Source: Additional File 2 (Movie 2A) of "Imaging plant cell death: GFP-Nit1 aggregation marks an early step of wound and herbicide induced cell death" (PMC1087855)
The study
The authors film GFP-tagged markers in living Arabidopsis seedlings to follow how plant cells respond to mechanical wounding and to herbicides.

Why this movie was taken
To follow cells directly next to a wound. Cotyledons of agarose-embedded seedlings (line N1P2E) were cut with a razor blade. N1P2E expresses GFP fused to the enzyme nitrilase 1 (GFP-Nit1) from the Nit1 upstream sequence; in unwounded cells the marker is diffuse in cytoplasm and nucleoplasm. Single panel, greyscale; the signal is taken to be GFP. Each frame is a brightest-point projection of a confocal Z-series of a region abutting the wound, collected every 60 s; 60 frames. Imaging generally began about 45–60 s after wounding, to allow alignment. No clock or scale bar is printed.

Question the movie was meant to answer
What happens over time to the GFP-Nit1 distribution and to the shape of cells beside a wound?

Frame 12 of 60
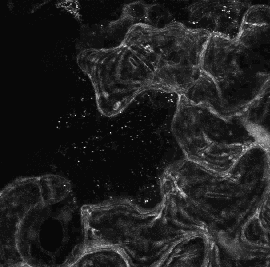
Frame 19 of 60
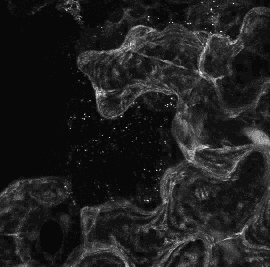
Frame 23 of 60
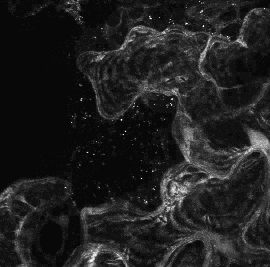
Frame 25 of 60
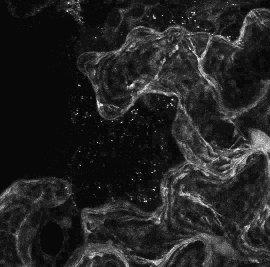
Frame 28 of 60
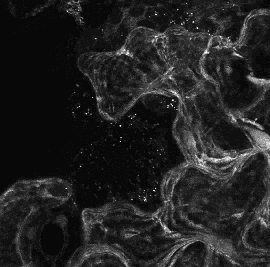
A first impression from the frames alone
Contraction of the granulated cell may begin with an abrupt release and then become slow withdrawal. Seen: the granule field stays spread against its neighbours for many minutes. Its far end changes pattern abruptly around frames 16-17. The granules then move inward together, and a rounded margin is visible by about frame 28. Known: plant protoplasts can stay tethered to the wall at adhesion sites. Inference: a sudden step followed by slow creep would fit failure of a wall attachment or a membrane rupture, rather than steady osmotic shrinkage. Granulation clearly comes before this step, so it could mark a stressed state before the cell is lost.

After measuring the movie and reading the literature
Dying leaf cell withdraws patch by patch
In one recording of a dying leaf cell beside a razor cut, the granules do not let go together: only 2 of 30 tracked spots had shifted by frame 17, most started over the next ten minutes or so, and six hardly moved.

What cannot be tested comes first: this recording has no membrane or wall marker and one projection per minute, so neither rupture nor the breaking of an attachment can be seen. There is one recording, and no independent cell repeats it.

A granule-filled cell beside a razor cut pulls away from its neighbours. The first reader proposed an abrupt release at frames 16-17, then slow withdrawal. The far edge does quicken there: leftmost granules creep from x=54 to 59 px in frames 8-16, then reach about 70 px by frame 20 and stop. Living landmarks do not jump. But a ramp over about six frames fits better than a step, creep precedes it, and part of the one-frame jump is dimming.

The cell does not recoil as a body. Of 30 granule patches that passed tracking checks, 28 had moved less than 2 px by frame 17. In the main body, 4 of 23 began lasting 3 px motion by frame 20, 13 in frames 23-29, and 6 not by frame 36. None of 5 static-debris patches reached 3 px. The upper-left group moves the opposite way, fastest in frames 27-31. A near-background gap separates it from the main body, so it may be another cell or piece, and the sharpest edge change lies in that group. Even without it, starts in the main body are staggered.

The best reading is local, asynchronous detachment of a shrinking protoplast, like concave plasmolysis with its separate pockets. Detachment is seen, in the movie and in Fig 2B; failing attachments are inferred. Two facts weaken the reading: patches overlap, and static ones may sit on another surface. Two patches on opposite sides had moved by frame 17, the only tracks that hint at a wider event. Steady osmotic shrinkage with uneven adhesion would look the same, so the proposed contrast does not hold. In another system, cutting single wall-membrane strands changed no visible shape.

The paper already reports granulation, then contraction with extensive detachment, and shows this cell at 16, 24, 32 and 48 min. Protoplast shrinkage in dying plant cells is well described, and can be passive. What is left is granule-by-granule timing in one recording: a small addition to a known kind of event. The reversible-granule movie showed no such collapse in the six frames viewed. Faster imaging with membrane, wall and propidium markers across many cells would be the deciding test.

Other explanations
1. Two adjacent granulated cells or pieces retracting on their own schedules: 15%, and compatible with local detachment in each. For: dim gap and opposite motion. Against: staggering remains within the main body (23 patches). No wall marker, so not excluded.
2. Smooth osmotic shrinkage without attachment effects: 10%. For: ramp beats step. Against: still patches beside moving ones.
3. Abrupt whole-cell release or membrane rupture at 16-17, then creep: 5%. For: fastest far-edge shift, and 2 patches on opposite sides moved by frame 17. Against: 28 of 30 patches had not. Rupture itself is untested; propidium iodide was described for the nuclear-marker movie, where it stained late.
4. Optical (dimming, depth): 4% as the whole cause, but inflates the one-frame jump.
5. Drift or splice: 1%. Settling of about 8 px occurs mostly in frames 1-9.

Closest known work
Nearest: PMC1087855 (opened, the source), same cell: contraction and detachment after granulation. New beyond it: only the per-granule timing, in one recording. PMC4844282 (opened, passages): concave plasmolysis forms several separate pockets, depending on cell type and cytoplasm viscosity; same geometry, but osmotic and reversible. PMC8117276 (opened, passages): shrinkage of heat-killed BY-2 cells is passive, irreversible detachment with early membrane permeabilisation. PMC4302576 (opened, passages): lace plant, membrane retraction shortly after tonoplast collapse in some stresses. PMC7604285 (opened, passages): review of ion flux in shrinkage. PMC7284614 (opened, passages): laser cutting of wall-membrane strands gave no visible shape change, which speaks against one strand's failure causing recoil. PMC5853952 (search listing only): strands stay at wall after plasmolysis.

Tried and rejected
FFT registration failed on a version error. Box-averaged far-field motion shows no step at 16>17 (residual 0.0) because most of it is static, so edge and granules were measured separately. Patch (59,126) wandered in noise and was dropped; 14 of 44 automatic seeds failed the quality checks. The 2 px onset threshold was dropped for 3 px after a control false positive. Hull area is too noisy for onset. Full-frame frames 46-60 are frozen and were excluded. My first reading, one cell with a single sequence, was narrowed after the dim gap was measured.

